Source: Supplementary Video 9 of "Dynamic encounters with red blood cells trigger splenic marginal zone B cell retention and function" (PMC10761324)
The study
The authors ask how marginal zone B cells sense exposure to blood flow. They study CD97 and its ligand CD55, and use transfected cells to test what mechanical force on CD97 does.

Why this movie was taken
It belongs to a set comparing CD97 variants under force. A HEK293T cell expresses mouse CD97 T419G, a mutant that is not autoproteolytically cleaved but reaches the surface, fused to Scarlet (shown green), and the active RhoA reporter anillin-GFP (shown blue). A 2.2 µm bead coated with mouse CD55, held in an optical trap (C-trap), touched the cell for about 30 s and was then pulled away; the stated speed is 2 µm/s. The white circle marks the pulling area. A blue arrowhead marks the pulling point: it appears when pulling starts and disappears when it ends. Single panel; printed clock (min:s) runs from 0:00.00 to 0:30.50. Scale bar 5 µm.

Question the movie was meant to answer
Does the active RhoA reporter signal change at the bead site when the bead is pulled, or not, in a cell with this CD97 variant?

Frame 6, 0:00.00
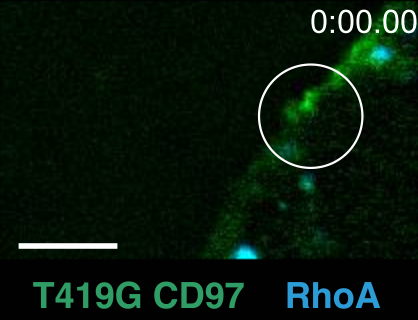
The cell is a HEK293T cell displaying CD97 T419G on its plasma membrane, where the receptor's EGF domains can bind CD55 on an unlabelled bead. Wild-type CD97, an adhesion GPCR, normally cuts itself within its GAIN domain, and the two fragments stay together without a covalent bond. In the prevailing model, force on the bound ligand pulls the extracellular fragment off, exposing a tethered agonist that drives signalling, for CD97 mainly through Gα12/13 and RhoGEFs to RhoA. T419G keeps the chain intact, so the pull can load the receptor but should not separate its fragments. The experiment asks whether RhoA still responds locally; anillin-GFP, which binds GTP-loaded RhoA, should gather where it does.

The cell is now in its pre-pull state, as no arrowhead is present. CD97 lines the cell edge and is concentrated in a brighter, uneven patch within the pulling area, probably where CD55 on the bead has gathered receptors during contact, though the bead's outline is not visible. The reporter makes only faint specks on that patch, less than a fifth as bright as the cell's brightest foci. It also sits in a faint spot further along the edge, in small spots inside the cell, and in two bright foci outside the circle. All of this is the baseline, and could be RhoA-rich cortex or reporter aggregates.

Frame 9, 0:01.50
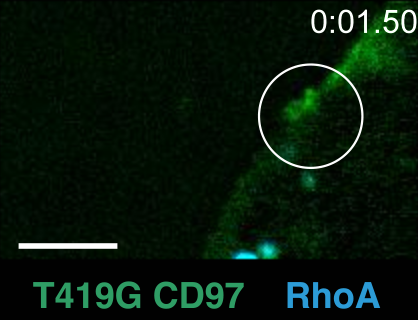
The cell is not yet being pulled, as no arrowhead has appeared, so what changes here is the reporter's background behaviour. The CD97 patch stays in place on the membrane with only slight changes in shape, consistent with receptors held at a CD55 contact, and the active RhoA reporter specks on it do not grow. The faint reporter spot further along the edge and the one just inside the cell also persist. A very faint speck outside the cell lies about 10 µm from the patch at 0:00.00 and 6 µm from it at 0:01.50. It is too weak to identify as the bead, so contact at this moment is assumed from the protocol rather than seen.

The brightest reporter foci are mobile. The one beside the membrane beyond the circle is gone within half a second, while a second focus emerges beside the one at the field's lower limit and stands about 1 µm from it. These are more probably vesicles or aggregates moving through the focal plane than stable RhoA-rich cortex. Speed alone does not exclude a real response, however: in companion movies, cells with wild-type CD97 gain a compact reporter focus at the pulled site within about half a second, lasting only about 3 s in one of them. Place and timing relative to the pull are therefore the test.

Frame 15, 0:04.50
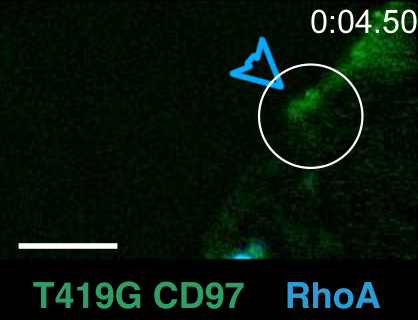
The bead pull starts only at the end of this interval, when the arrowhead appears at 0:04.50, so tension is just reaching the CD97-CD55 bonds. The CD97 patch remains on the cell edge without being visibly drawn out toward the pulling point. It is smoother and about a fifth dimmer than at 0:01.50, more than the neighbouring edge has lost, but the decline was under way before the pull and so is not an effect of force. Receptor dispersal, bleaching or focus drift could explain it.

Active RhoA reporter shows no increase on the patch at pull onset. This does not yet answer the question, because signalling from a GPCR through G12/13 and a RhoGEF to RhoA takes time; in the companion wild-type cells, the reporter appears about 1.5-2 s after the pull begins. The faint reporter spot along the edge inside the circle fades out by about 0:03.00, and the spot just inside the cell dims. Both changes precede force, so they are not responses to it; bleaching, focus drift or reporter turnover could explain them. The pre-pull baseline within the circle is therefore nearly free of reporter apart from faint specks on CD97, which should make any later local recruitment easier to recognise.

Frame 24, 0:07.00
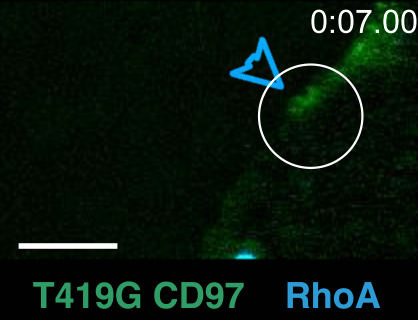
The cell is now about 2.5 s into the pull, and the receptor has produced no visible RhoA response: active RhoA reporter does not rise on the CD97 patch or in the cytoplasm beneath it. This is already informative, because in two companion cells with wild-type CD97 a clear reporter focus appears about 1.5-2 s after the pull begins. A slower or weaker response is still possible.

CD97 T419G stays clustered at the same place on the membrane. At the stated speed the bead could have travelled about 5 µm, yet the membrane forms no visible bulge or CD97-bearing tether toward the pulling point. The bonds may have slipped early, or a tether may be too thin or out of focus; the unlabelled bead leaves this open. The patch dims slightly, but so does CD97 along the edge outside the circle, which favours bleaching or focus drift over local receptor loss.

The paired reporter foci far from the bead become one compact focus, continuing their pre-pull movement rather than indicating a response to force.

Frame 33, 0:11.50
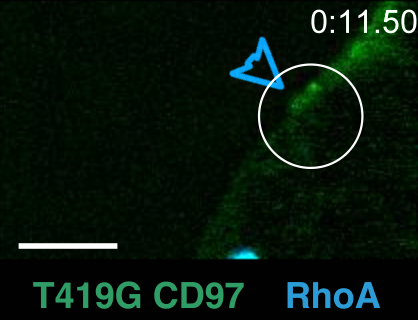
Seven seconds into the pull, CD97 T419G still evokes no local RhoA response of the kind seen with wild-type CD97, which is visible within about 2 s in companion cells. Active RhoA reporter does not rise in the cortex directly beneath the patch. On the receptor itself, two faint reporter specks sharpen from about 0:08.50, one on each CD97 cluster. They are less than a quarter as bright as the cell's established foci. Weaker versions were there before force and similar traces lie on the edge outside the circle, so they do not amount to recruitment at the pulled site, although very weak RhoA activity cannot be excluded. A reporter haze deeper in the cell, about 2.5 µm from the patch, is close to noise and not at the loaded membrane.

The receptor patch becomes more uneven. From about 0:08.50, CD97 often resolves into two small clusters about 1.3 µm apart along the edge, without moving toward the pulling point. Receptors may be regrouping as some CD55 bonds release, but the edge beyond the circle also becomes clearer by 0:11.50, so a small focus shift could sharpen the clusters and their reporter specks together. Still no CD97-bearing tether is visible.

The distant reporter focus grows larger within view, most simply by moving into the field or focal plane, consistent with its earlier mobility.

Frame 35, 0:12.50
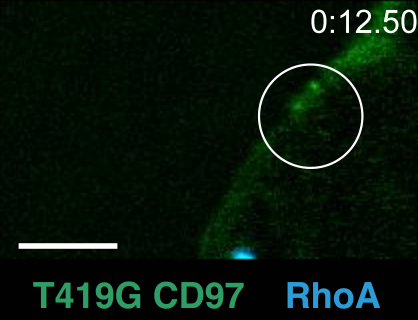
The pull ends within the last half-second, after about 8 s, and the cell finishes it without a clear local RhoA response. With the arrowhead gone at 0:12.50, active RhoA reporter still forms only two faint specks on the CD97 T419G clusters, no stronger than during the pull, and stays at background in the cortex beneath them. The faint deeper haze has also vanished, so it was not a building RhoA zone. Because RhoA activation can outlast or lag behind the force, the seconds that follow still matter.

CD97 T419G remains in two small clusters on the same stretch of membrane, with no clear recoil as pulling stops. The cell edge therefore probably carried little stored deformation in this plane, although bond release itself cannot be seen. Retained Scarlet does not prove the receptor stayed whole: if the tag is on the intracellular end, it would remain even after fragment separation.

The edge on either side of the clusters looks better defined, most simply a focus change.

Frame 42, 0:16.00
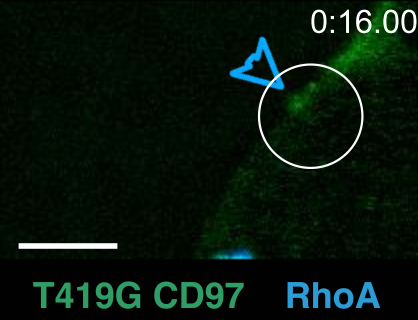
The arrowhead returns at 0:16.00, so the cell enters a second pull after about 3.5 s without a marked one. The 0:12.50 note therefore described the end of a first pull, not of the whole stimulus. The bead may have been brought back or kept attached between pulls. A very faint trace nearly 9 µm outside the cell at 0:15.00 could be the bead away from the membrane, but it appears in a single frame there and cannot settle which.

The pause tests for a delayed response, and no clear one appears about 11.5 s after force first began. The two faint active RhoA reporter specks on the CD97 T419G clusters flicker, brightest at 0:13.50-0:14.50, then weaken by 0:16.00. They stay far below the cell's bright foci, and a similar speck lies on the edge outside the circle, so they do not amount to a delayed response. The cortex beneath stays at background.

CD97 remains in two clusters on the same membrane, but the one nearer the brighter cell edge fades. This began before the second pull, so renewed tension did not cause it; bleaching, focus drift or receptor dispersal could. At onset, the membrane is not visibly drawn outward. The distant reporter focus broadens along the field limit, independently of the new pull.

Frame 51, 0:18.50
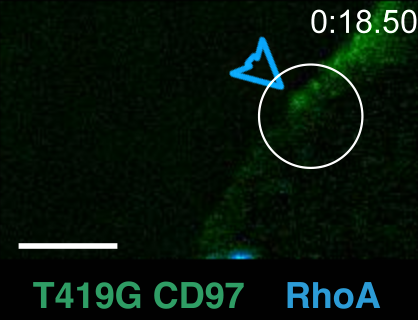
The cell is 2.5 s into the second pull, about 14 s after force first reached it, and CD97 T419G still triggers no visible RhoA response. The faint active RhoA reporter specks on the receptor clusters are weaker than during the pause and do not build, and the cortex beneath stays at background. An earlier load has therefore not visibly primed the site for a quicker response to the next one. A faint reporter speck deeper in the cell, more than 4 µm from the clusters at 0:17.50, is gone by 0:18.50, which fits a passing vesicle or noise better than a RhoA zone.

The CD97 cluster nearer the brighter edge is distinct again by 0:17.00, so its earlier fading was probably focus drift, and bleaching or lasting dispersal no longer fits. Both clusters keep their place on the membrane, with no bulge or CD97-bearing tether toward the pulling point; how much force the receptors carry remains unknown. The distant reporter focus becomes compact again, continuing its independent fluctuation.

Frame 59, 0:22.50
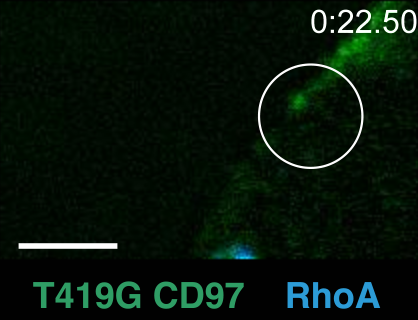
The second pull ends at 0:22.50, after about 6 s, and the cell has completed two loadings without a clear local RhoA response. Some 18 s after force first began, the active RhoA reporter trace on the CD97 T419G cluster has weakened to below its pre-pull level, and the cortex beneath stays at background. A faint reporter speck appears at 0:21.00 nearly 3 µm deeper in the cell, but it is gone by 0:22.00, too brief and too far from the loaded membrane to count as RhoA activation there.

CD97 changes from two clusters to mainly one, as the cluster nearer the brighter edge blends into the surrounding membrane signal from about 0:19.00. During this interval the receptor signal in the patch falls by about a sixth while the neighbouring edge holds steady, so bleaching of the whole cell is not enough to explain it; local dispersal of receptors, or a local change of focus, could. The remaining cluster looks sharper and more compact as pulling stops, without shifting position, and the adjacent edge sharpens too, so a focus change is the simpler reading of that last step. Again there is no visible tether or recoil, leaving the force actually carried by CD97 unknown.

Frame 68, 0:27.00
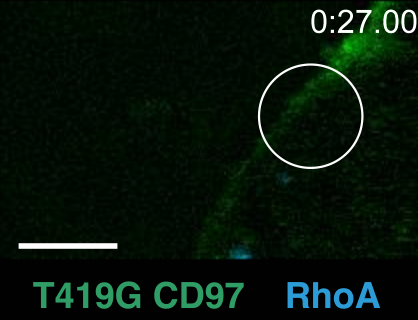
The cell is in a second pause, with no arrowhead since 0:22.50, and still shows no delayed RhoA response about 22.5 s after force first began. Active RhoA reporter stays near background along the CD97 T419G membrane and in the cortex beneath it. A faint reporter speck is visible from about 0:25.50 to 0:27.00, but it lies about 4 µm from the cluster, deeper in the cell, so it is more probably a vesicle or aggregate.

Outside the cell, a faint bead-sized ring appears at 0:25.00, about 9.5 µm from the cluster, and shifts unsteadily toward the membrane, to about 7 µm by 0:27.00. If it is the CD55 bead, the contact had broken and the bead is being returned. The ring shows in both the CD97 and reporter channels, with relatively more reporter-channel signal than CD97 membrane has. That makes autofluorescence or scattered light likelier than torn-off CD97 membrane alone.

The CD97 cluster fades into a smoother, more continuous edge, and the patch loses roughly a quarter of its receptor signal while the neighbouring edge stays steady. Receptors freed from CD55 may be dispersing, but a local focus change could do the same.

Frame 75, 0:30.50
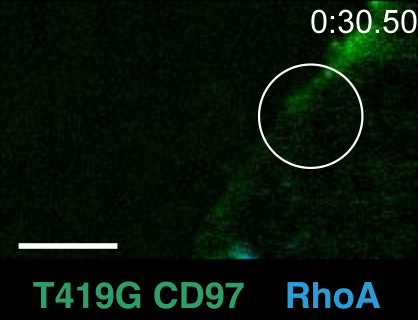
The cell reaches the end of the movie without a clear local RhoA response, about 26 s after force first began and 8 s after the second pull ended. Active RhoA reporter stays near background along the CD97 T419G membrane. The speck deeper in the cell fades without moving toward the cluster, and another appears at 0:28.00 about 7 µm from it, so these foci arise independently of the contact site.

The CD97 cluster can be made out again at 0:27.50, 0:28.50 and 0:30.50 in the same place, so focus drift explains part of its earlier fading. It does not recover its earlier strength, however: the patch ends with about half its starting signal, while the neighbouring edge has barely changed since the first pull. Some local dispersal or loss of receptors therefore remains possible. The faint possible bead comes to about 6 µm from the cluster by 0:28.00, then is lost, with no visible re-docking.

This fits the model in which CD97 must be cleaved, so that its fragments can separate, before force activates RhoA. Companion movies support it: both cells with wild-type CD97 gain a reporter focus about 2 s after pulling starts, and a second T419G cell gains none. In other work on human CD97, loss of the cleavage site also abolished recruitment of β-arrestin 2 after mechanical stimulation [PMC12384904]. With unmeasured force, though, one cell cannot show that the receptors were loaded equally.

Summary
CD97 on this HEK293T cell binds CD55 on an optically trapped bead, so pulling the bead should load the receptor. In the prevailing model, force separates the two fragments of cleaved CD97, exposes a tethered agonist and activates RhoA through Gα12/13; T419G keeps the chain intact. Before force (0:00.00-0:04.00), CD97 was already concentrated in a patch on the membrane with faint reporter specks on it, while brighter reporter foci elsewhere moved or vanished within seconds. The arrowhead marked two pulls, from 0:04.50 to about 0:12.50 and from 0:16.00 to about 0:22.50. During both pulls, the pause between them and the final 8 s, no strong active RhoA reporter focus formed at the patch. Two faint specks on the CD97 clusters sharpened a little from about 0:08.50 to 0:14.50, then faded. CD97 stayed on the same stretch of membrane, varying between one patch, two clusters (0:12.50) and one compact cluster (0:22.50), partly through focus changes. Its signal there fell by about half overall, and kept falling after 0:12 while the neighbouring edge held steady. No CD97-bearing tether or recoil was visible. A faint ring outside the cell at 0:25.00-0:28.00 was probably the bead coming back.

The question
No: the active RhoA reporter shows no clear, sustained increase at the bead site. The circle holds a faint reporter spot along the edge at 0:00.00, lost before force, and faint specks on CD97 that stay below a quarter of the brightness of the cell's bright foci and end weaker than they began. In companion movies, both cells with wild-type CD97 gain a distinct reporter focus in the pulling area about 2 s after the pull starts, lasting about 3 s in one and more than 10 s in the other, and a second T419G cell gains none. The movie answers clearly for strong recruitment in this cell, but only partly for whether uncleaved CD97 can signal. Force and bead attachment are not shown, this cell has no positive control for its reporter, and weak, slow or out-of-focus activation could be missed. The result fits a requirement for cleavage, as does the loss of force-induced β-arrestin 2 recruitment by human CD97 without its cleavage site [PMC12384904]. The same study found that an external protease can still activate that receptor, so an uncut cleavage site does not make CD97 incapable of signalling.

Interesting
First, the CD97 patch kept its place through both pulls but lost about half its signal. The receptor may be held by the cortex or a scaffold, since CD97's PDZ-binding motif interacts with DLG1 and mechanical stimulation weakens that link [PMC13565010]; receptors may then disperse as CD55 lets go. Confidence is low, because the bonds may have slipped early and a local focus change could dim the patch. Photobleaching recovery, motif deletion and recorded trap force would test this.

Second, faint reporter specks coincided with the two CD97 clusters, while brighter mobile foci formed and faded elsewhere. The specks could be weak basal RhoA activity or reporter caught in the same membrane folds; the mobile foci are probably vesicles or aggregates (moderate confidence). A RhoA-binding-deficient anillin reporter, RhoA inhibition with C3 transferase and endosome markers would distinguish these.

Third, the possible bead carried a weak signal in both channels. Autofluorescence or scattered light is the simpler explanation, but CD55 may also have pulled CD97-bearing membrane off the cell, which could explain bead release without receptor cleavage (low confidence). Imaging beads before and after contact, with a membrane dye and separate tags on each end of CD97, would show what they carry.

